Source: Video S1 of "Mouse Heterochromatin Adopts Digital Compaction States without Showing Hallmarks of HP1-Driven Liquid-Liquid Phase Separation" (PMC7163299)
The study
The authors examine biophysical properties of heterochromatin and of heterochromatin protein 1 (HP1) in living cells. One tool is the optodroplet system: a protein of interest is fused to PHR, the light-sensitive part of cryptochrome 2, which becomes self-adhesive in blue light and reverts without it, and to mCherry for imaging.

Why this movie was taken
It belongs to the measurements of optodroplets after blue light is switched off, made with several fusion proteins. It shows a living human U2OS osteosarcoma cell expressing PHR-mCherry-FUSN-HP1α (HP1α joined to the N-terminal disordered region of FUS). A short 488 nm pulse was given first to induce optodroplets; the cell was then imaged with a 561 nm laser, without blue light. Single grey panel: brightness reports the mCherry-tagged fusion protein. Confocal, 10 s per frame, printed clock 0 to 990 s. Frames were registered to compensate for cell motion. Scale bar 5 µm.

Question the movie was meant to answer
What happens to the optodroplets over time once blue light is off?

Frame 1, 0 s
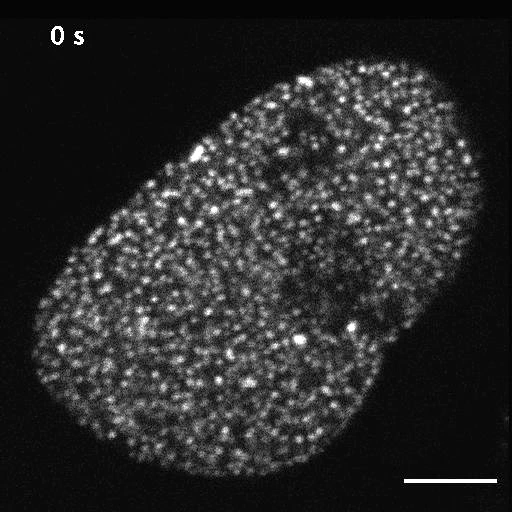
The PHR-mCherry-FUSN-HP1α fusion fills the nucleus of this U2OS cell, and the preceding blue pulse has left it gathered into hundreds of small optodroplets. Three kinds of attraction can act on it. Light-activated PHR self-associates; the disordered FUSN tail adds weak multivalent contacts; and HP1α is known to dimerize through its chromoshadow domain and to bind H3K9-methylated nucleosomes through its chromodomain, tethering it to heterochromatin.

Most puncta are about half a micrometre or less, close to the resolution limit, and spread through the nucleoplasm with dimmer fusion protein between them. Such small, dispersed assemblies suggest many nucleation sites and little coarsening, probably because chromatin restricts their movement and fusion. The darker, droplet-poor regions are probably nucleoli. A few larger, brighter patches lie at the nuclear edge and beside a dark region, where heterochromatin often sits; they may be HP1α-rich chromatin that existed before the pulse, though one frame cannot show that.

With blue light off, PHR should revert to its non-adhesive state over minutes. If the droplets need PHR contacts, they should dissolve back into the nucleoplasm; if FUSN, HP1α or chromatin contacts suffice, they should persist. Bright patches held by chromatin binding could outlast the rest.

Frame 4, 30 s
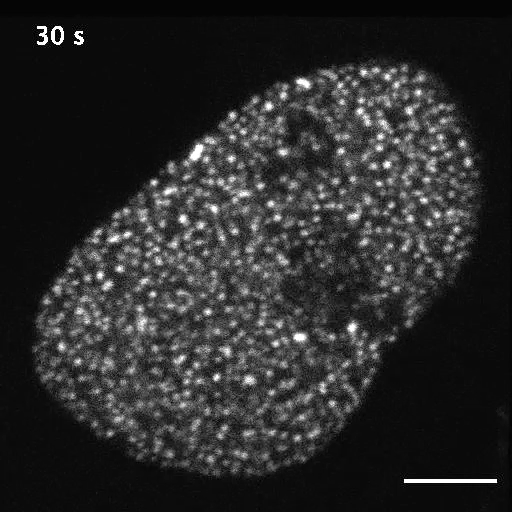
The droplets have not begun to dissolve visibly: 30 s into the dark, the fusion protein is still concentrated in hundreds of puncta, with no clear rise in the dim pool between them. This does not yet separate the possible holding forces. Cryptochrome 2 is known to revert over minutes, so most PHR is probably still adhesive, and FUSN and HP1α contacts have not yet been tested alone.

The small droplets jostle by only about a tenth of a micrometre, and hardly more over 30 s than over 10 s, less than their half-micrometre spacing; they also change in brightness from frame to frame, while their overall distribution stays the same. That fits confined motion within the chromatin mesh, though some changes must be droplets crossing the focal plane. I see no convincing fusion or coarsening. The brightest patches, at the nuclear edge and beside the presumed nucleolus, hold position and shape, as expected if chromatin anchors them, although larger bodies would also move more slowly.

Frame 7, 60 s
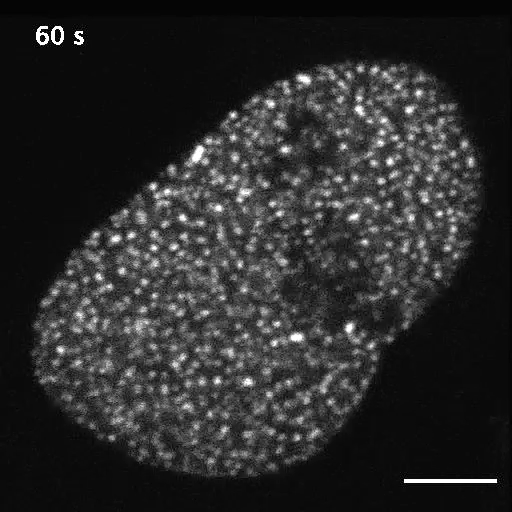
The droplets have begun to give up a little fusion protein a minute into the dark. Hundreds of puncta remain, but their contrast is now roughly 5–10% below that at 0 s and the dim pool between them in the broad half is about a tenth fuller. Loss this slow at the start fits droplets that contain spare PHR contacts: cryptochrome 2 is known to revert over minutes, so enough PHR probably remains active to bridge molecules. FUSN and HP1α contacts may be helping, but this interval cannot separate their contributions.

Near the upper nuclear edge, a short row of neighbouring droplets draws together into one brighter, slightly elongated spot by 60 s. This could be an early coalescence, but near the resolution limit two droplets lying side by side or shifting in focus would look the same, so it does not show that they are liquid. Most neighbours stay separate, so coarsening is at most rare. The bright patches at the nuclear edge and beside the presumed nucleolus persist, still consistent with anchoring to chromatin.

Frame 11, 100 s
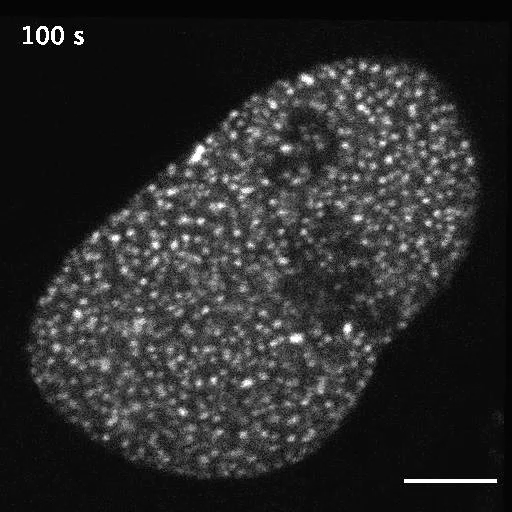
The optodroplets are loosening across the nucleus. Between 60 and 100 s their contrast drops to about four fifths of the starting value and the dim pool keeps rising, though hundreds of puncta remain. Gradual PHR reversion could do this, as each molecule in a droplet loses its light-induced partners. The faint puncta lose the larger share of their brightness, but brighter droplets dim as well, so the loss is general. The droplets lose brightness while the pool rises and the nucleus as a whole keeps its signal, so bleaching cannot explain the change.

The large patches at the nuclear edge and beside the presumed nucleolus nearly keep their brightness, still consistent with HP1α bound to chromatin, although a large reserve of protein would also delay visible loss. The row of droplets near the upper edge that looked joined at 60 s appears as separate neighbours again from 70 s, so these had probably only lain side by side. Medium-sized droplets stay recognisable while shifting only slightly, supporting confinement. I see no new clear fusions, so coarsening is unlikely to explain the thinning.

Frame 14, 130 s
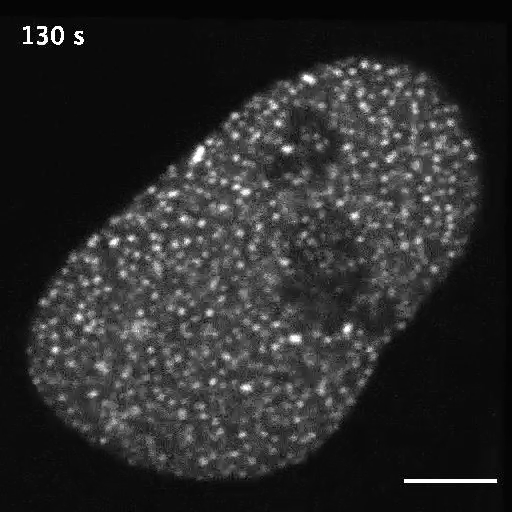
The optodroplets are losing fusion protein to the nucleoplasm. Between 100 and 130 s their contrast falls to about 70% of the starting value, roughly twice as fast as in the first minute, and the dim pool in the broad half is now about a third fuller than at 0 s while the whole nucleus has lost no signal. That is redistribution of protein, not bleaching. It fits PHR reverting molecule by molecule: early losses are tolerated, then droplets with few adhesive partners left begin to empty. Single puncta still flicker between frames, and hundreds remain.

The compact bright patches at the nuclear edge and beside the dark region remain in place. Two hazier, broader patches within the broad half also persist, with ill-defined borders unlike the round droplets. They may be chromatin domains enriched in HP1α, where nucleosome binding would hold the fusion without PHR contacts, but only their survival after the small droplets go would support that. Recognisable droplets move only slightly and none clearly merge, so fusion is unlikely to explain the fading.

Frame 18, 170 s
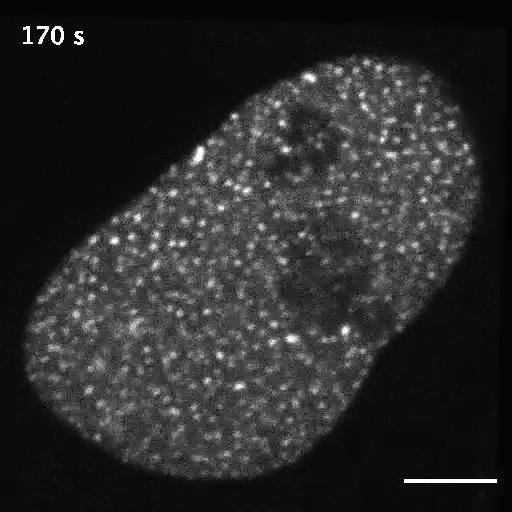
The optodroplets are emptying at close to their fastest rate, about three minutes into the dark. Between 130 and 170 s their contrast falls from about 70% to about 55–60% of the starting value in both halves of the nucleus, and the nucleoplasm between them becomes fuller and more even. Hundreds remain, so enough PHR contacts probably survive, perhaps helped by FUSN and HP1α, to hold most droplets together while individual molecules escape.

The presumed nucleoli now stand out as smoother dark areas with fewer puncta over them. Released fusion spreading through the nucleoplasm but largely kept out of nucleoli would produce this, although a small focus shift that removes overlying droplets would too.

The large patches now begin to differ: the two at the nuclear edge keep nearly all their brightness, while those beside the larger nucleolus slip by about a tenth, so part of their protein probably depends on PHR. The hazy patches in the broad half weaken too but stay clearly richer than the nucleoplasm around them, so chromatin-anchored HP1α there remains possible, though defocused droplet clusters could look the same. I see no clear fusion.

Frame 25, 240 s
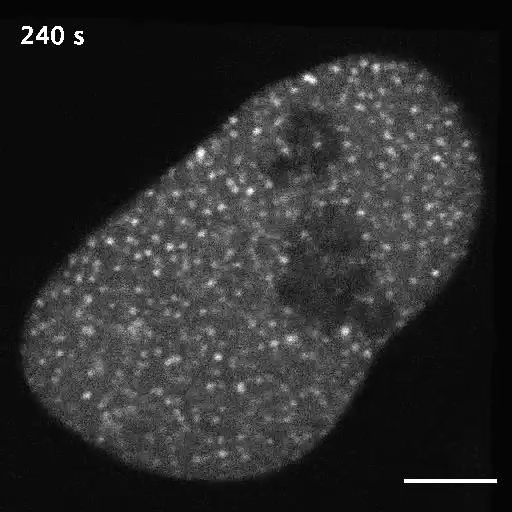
The optodroplets are now clearly dissolving: between 170 and 240 s many small puncta vanish or dim throughout the nucleus, while the nucleoplasm between them becomes brighter and smoother. Half of the initial condensed signal is gone by about 200 s. The rise in the dim pool is what released fusion protein should produce, and neither bleaching nor simple focus loss would readily explain it. The loss is gradual, as expected if PHR molecules revert independently and each droplet falls apart once too few adhesive partners remain. FUSN and HP1α contacts therefore seem too weak to hold most of these droplets at this concentration. The presumed nucleoli look darker against the filling nucleoplasm, supporting exclusion of the freed protein.

The bright bodies lose protein too, but unequally. The elongated patch on the long nuclear edge shrinks to a smaller spot and both bodies below the larger nucleolus dim, one of them by more than a third, so part of their protein was probably held by PHR, although a focus shift could contribute. The patch nearer the narrow end holds best. The hazy patches remain visible at their old sites, keeping chromatin anchoring possible.

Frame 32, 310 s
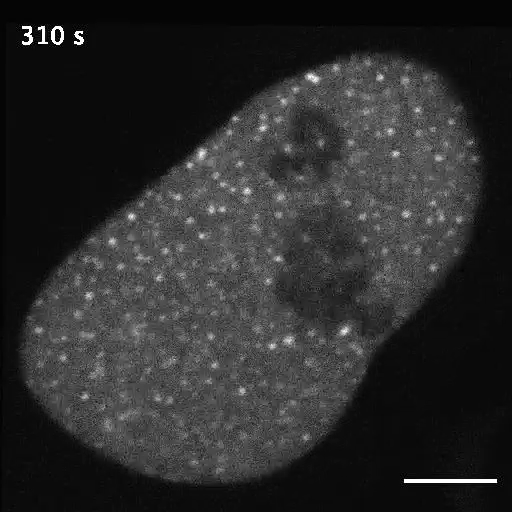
The fusion protein keeps leaving the optodroplets, and by 310 s most of the faint puncta have gone, most completely in the broad half of the nucleus. The loss is steady across the interval, with the dimmest droplets going first while scattered brighter ones remain. This fits falling PHR valence: as molecules revert, more free protein is needed to sustain a droplet, and those holding least run out first. Survivors do not visibly grow or merge, so released protein is probably joining the now smoother nucleoplasmic pool rather than feeding larger droplets. FUSN and HP1α contacts may slow this but do not prevent it.

The patches at the nuclear edge and beside the presumed nucleolus persist, and two small spots within the upper nucleolar area stay in place throughout. Those may sit on nucleolus-associated chromatin, though slow-dissolving droplets would look alike. One hazy patch in the broad half remains faintly visible, so HP1α anchoring there is still only possible.

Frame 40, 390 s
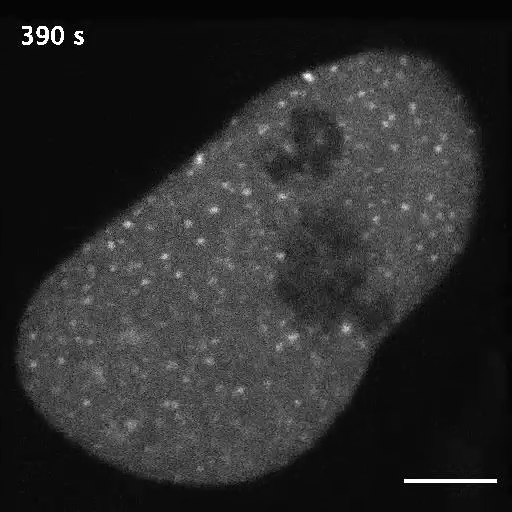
The optodroplets keep emptying into the nucleoplasm: between 310 and 390 s the surviving puncta become fewer and fainter, leaving about a tenth of the initial condensed signal, and a chain of small droplets on the long-edge side of the upper nucleolus thins to two or three. The fusion protein is approaching its dispersed state, as expected when too few adhesive PHR molecules remain.

Just below that chain, two neighbouring droplets draw together by 350 s, look like one elongated body at 350–360 s, and cannot be told apart at 370–390 s. They are close to the resolution limit, so they may be touching or overlapping in depth and not merging; nothing here shows that they have become one liquid body. Such an isolated encounter cannot explain the widespread loss.

The two spots in the upper nucleolar area have dimmed, weakening my idea that chromatin anchors them. The bright edge patches and those beside the larger nucleolus persist, and hazy patches in the broad half remain while droplets around them fade, which strengthens the case for chromatin-bound HP1α there.

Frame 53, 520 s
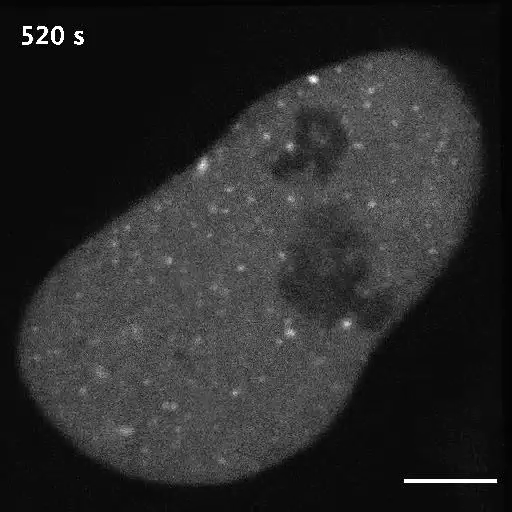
The optodroplets are approaching complete dispersal: between 390 and 520 s most remaining small puncta fade gradually, and the fusion protein becomes an almost even nucleoplasmic pool, still lower in the presumed nucleoli. This fits continuing PHR reversion; the attached FUSN and HP1α do not sustain most droplets at this concentration. Survivors do not visibly grow, so coarsening still cannot account for the loss.

The surviving bodies now stand out by position. Two at the nuclear edge and those beside the larger nucleolus have stopped losing protein, their brightness changing by less than a tenth, and at least two hazy patches in the broad half outlast nearby droplets. HP1α bound to methylated chromatin probably holds these, although large droplets dissolving slowly remain possible. The spot in the cleft of the upper nucleolus is also still there and distinct, so I read too much into its dimming at 390 s; perinucleolar chromatin may anchor it.

The two droplets near this nucleolus that could not be told apart at 390 s show up as two again from 400 s and lie clearly side by side at 490–520 s. They had touched or overlapped without fusing, so this encounter gives no evidence of liquid coalescence.

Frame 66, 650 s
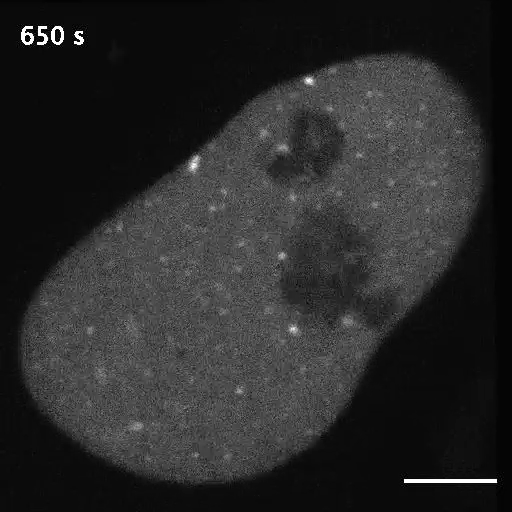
The fusion protein is in the slow tail of dispersal. Between 520 and 650 s the remaining small puncta become sparser and fainter in both halves of the nucleus, but each step is small because almost no condensed protein is left. Cryptochrome 2 is known to revert over minutes, so by now most PHR has probably lost its adhesiveness, and FUSN and HP1α contacts fail to rebuild droplets from the pool.

What remains is increasingly a fixed set of sites: two bright spots at the nuclear edge, spots bordering both presumed nucleoli, and hazy patches in the broad half. These sites no longer change in step. The spot on the long nuclear edge and one body below the larger nucleolus brighten by about a quarter or more, the other body below it dims and becomes diffuse, and a hazy patch near the far end sharpens into a compact spot. Opposite changes like these fit a slow tilt or focus drift of the nucleus better than release of protein; true gain at chromatin is possible but untested. For the same reason, a paired body in the broad half that fades from view may have left focus as easily as dissolved. Of the two close droplets near the upper nucleolus, only one stays distinct. Persistence of the fixed sites while droplets nearby fade still favours HP1α held on chromatin.

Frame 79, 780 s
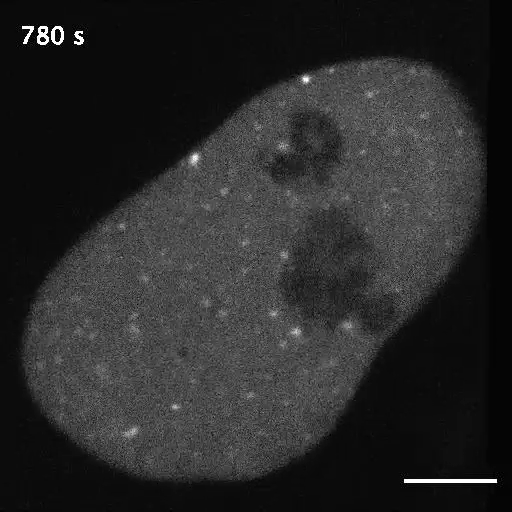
The fusion protein is now close to a steady distribution: little more leaves condensed bodies between 650 and 780 s, and the nucleoplasmic pool stays nearly even and lower in the presumed nucleoli. The last faint puncta thin slightly in the narrow half. Several single spots change without a common direction. The spot between the two nucleoli fades almost to background, while the compact body near the far end brightens and a spot appears from about 770 s where the paired body in the broad half had faded. With so little adhesive PHR left, such opposite changes are probably bodies crossing the focal plane, so I read neither the fading as reversion nor the appearance as a new droplet.

The two nuclear-edge spots persist, as do most around the larger nucleolus. The body below it that looked diffuse at 650 s is distinct again, supporting focus rather than loss. The cleft spot by the upper nucleolus is dimmer, however, so its anchoring is less certain. Chromatin-bound HP1α remains the likeliest hold, but U2OS cells maintain telomeres by the ALT pathway, and ALT cells are known to carry PML bodies containing HP1 [PMC3039646], which could explain some compact survivors.

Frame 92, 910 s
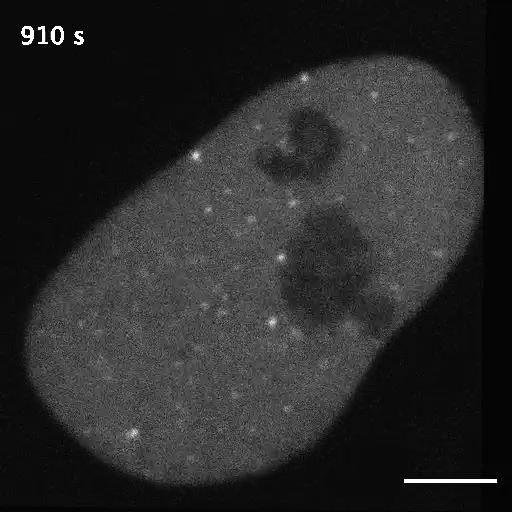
The fusion protein has essentially settled. Between 780 and 910 s I see no further general loss from condensed bodies, and the nucleoplasmic pool stays nearly even and low in the presumed nucleoli. In other cells, small clusters of cryptochrome 2 variants came apart within 10 min of darkness [PMC5601944], so little adhesive PHR should remain. At this concentration, FUSN and HP1α contacts do not rebuild the droplets.

Most changes in single bodies here come together between 800 and 820 s. Both bright bodies below the larger nucleolus fade, their neighbour and the spot on that nucleolus's flank brighten, the spot between the nucleoli is distinct again, both edge spots dim, the nucleolar outlines change, and the whole pool brightens by a few per cent. A slight tilt or focus shift of the nucleus explains this better than exchange of protein.

Both nuclear-edge spots and one near the far end persist. A stable scaffold, either methylated chromatin or PML bodies, probably holds them, but this movie cannot say which.

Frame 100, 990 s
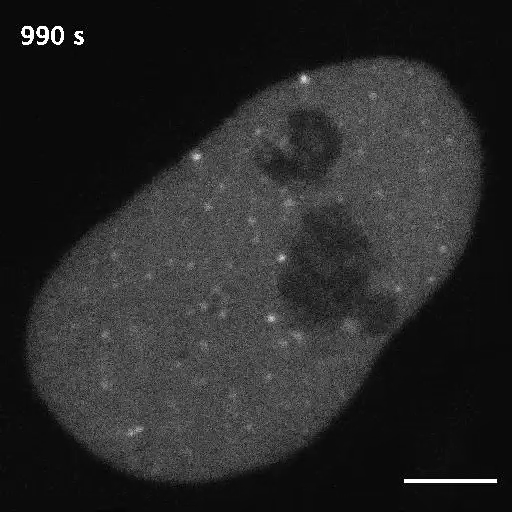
The fusion protein stays dispersed to the end: from 910 to 990 s I see no sustained loss from condensed bodies and no regrowth. Faint puncta flicker throughout the nucleoplasm, probably small residual clusters crossing the focal plane, so dissolution is nearly rather than strictly complete. Most droplets needed active PHR. FUSN and HP1α contacts cannot sustain them at this concentration, and the droplets did not harden into irreversible aggregates.

The lasting bodies keep their sites at the nuclear edge, beside and below the larger nucleolus, and in a small group within the broad half. The upper edge spot brightens again, as expected if focus had caused its earlier dimming. The spot near the far end stretches into a short double body by 990 s, perhaps splitting or turning, too late to tell. Stable positions favour a scaffold such as methylated chromatin or PML bodies, but without a pre-pulse frame or a second marker, this remains a guess.

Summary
In this U2OS nucleus, the HP1α fusion carries PHR, which self-adheres after blue light, and the weakly sticky FUSN tail. At 0 s it sits in hundreds of small optodroplets spread through the nucleoplasm. Loss starts slowly: condensed signal falls by only about 5–10% in the first minute, then faster, to about 70% at 130 s, half at about 200 s and 20% at 310 s. About 90% is gone by 6.5–7.5 min, while the pool between droplets brightens. By 520–650 s the fusion is nearly uniform but low in the presumed nucleoli. Little further loss follows to 990 s.

This course fits PHR molecules reverting independently (known to take minutes), so that droplets lose protein until too few adhesive partners remain. FUSN, HP1α and chromatin contacts did not sustain most droplets at this concentration. Droplets stayed confined, probably by chromatin, and none could be shown to merge. A few bodies at the nuclear edge and beside nucleoli lost part of their signal with the droplets, then held the rest, perhaps on a scaffold.

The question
After blue light is off, most optodroplets dissolve, half of the condensed signal by about 3.3 min and about 90% by about 7 min, and their protein returns to the nucleoplasm. The movie answers this clearly for this cell: compare 0, 100, 200, 310 and 520 s. Total nuclear signal does not fall below its starting value over the first 390 s and ends only about 6% below it, which excludes bleaching as the cause; scarce merging argues against coarsening. Assembly is therefore largely reversible, and most droplets depend on active PHR.

It answers only partly whether dissolution is complete, because some bright bodies and faint puncta remain and no pre-pulse frame shows whether they were already there. Focus shifts, notably at 800–810 s, limit what late changes in single bodies can mean. It cannot show how FUSN or HP1α affects the rate without other fusions and more cells.

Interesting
1. Some bodies at the nuclear edge and around nucleoli outlast the droplets and barely change from 390 to 520 s, while droplets nearby fade. HP1α may be held on methylated chromatin or in PML bodies, which contain HP1 in ALT cells [PMC3039646]. Alternatively, they may be large PHR clusters: with some cryptochrome 2 variants, large clusters lasted at least an hour in the dark while small ones went within 10 min [PMC5601944]. Persistence is fairly certain, the scaffold a guess. Image before the pulse, co-label H3K9me3 and PML, and test a chromodomain mutant.

2. Droplets stay small and numerous, moving about 0.1 µm over 10–30 s. Two near the upper nucleolus close up at about 350–390 s but are two again from 400 s, so they touched or overlapped without fusing. Chromatin may block encounters, or the droplets may not be liquid enough to fuse quickly. I am moderately confident of confinement; liquidity is untested. Track droplets in 3D with labelled chromatin, and bleach half of a larger droplet. Loosening chromatin with a deacetylase inhibitor is worth trying, but in U2OS cells this slowed the coarsening of other light-induced condensates [PMC12254321], so more merging should not be assumed.

3. Loss lags, then accelerates, and dim droplets lose the larger share of their brightness. Droplets may tolerate some PHR reversion before falling below a valence threshold. The lag is clear; the order is less so, since faint droplets also drop below detection sooner. Measure single-droplet intensities and compare PHR mutants with faster or slower reversion.

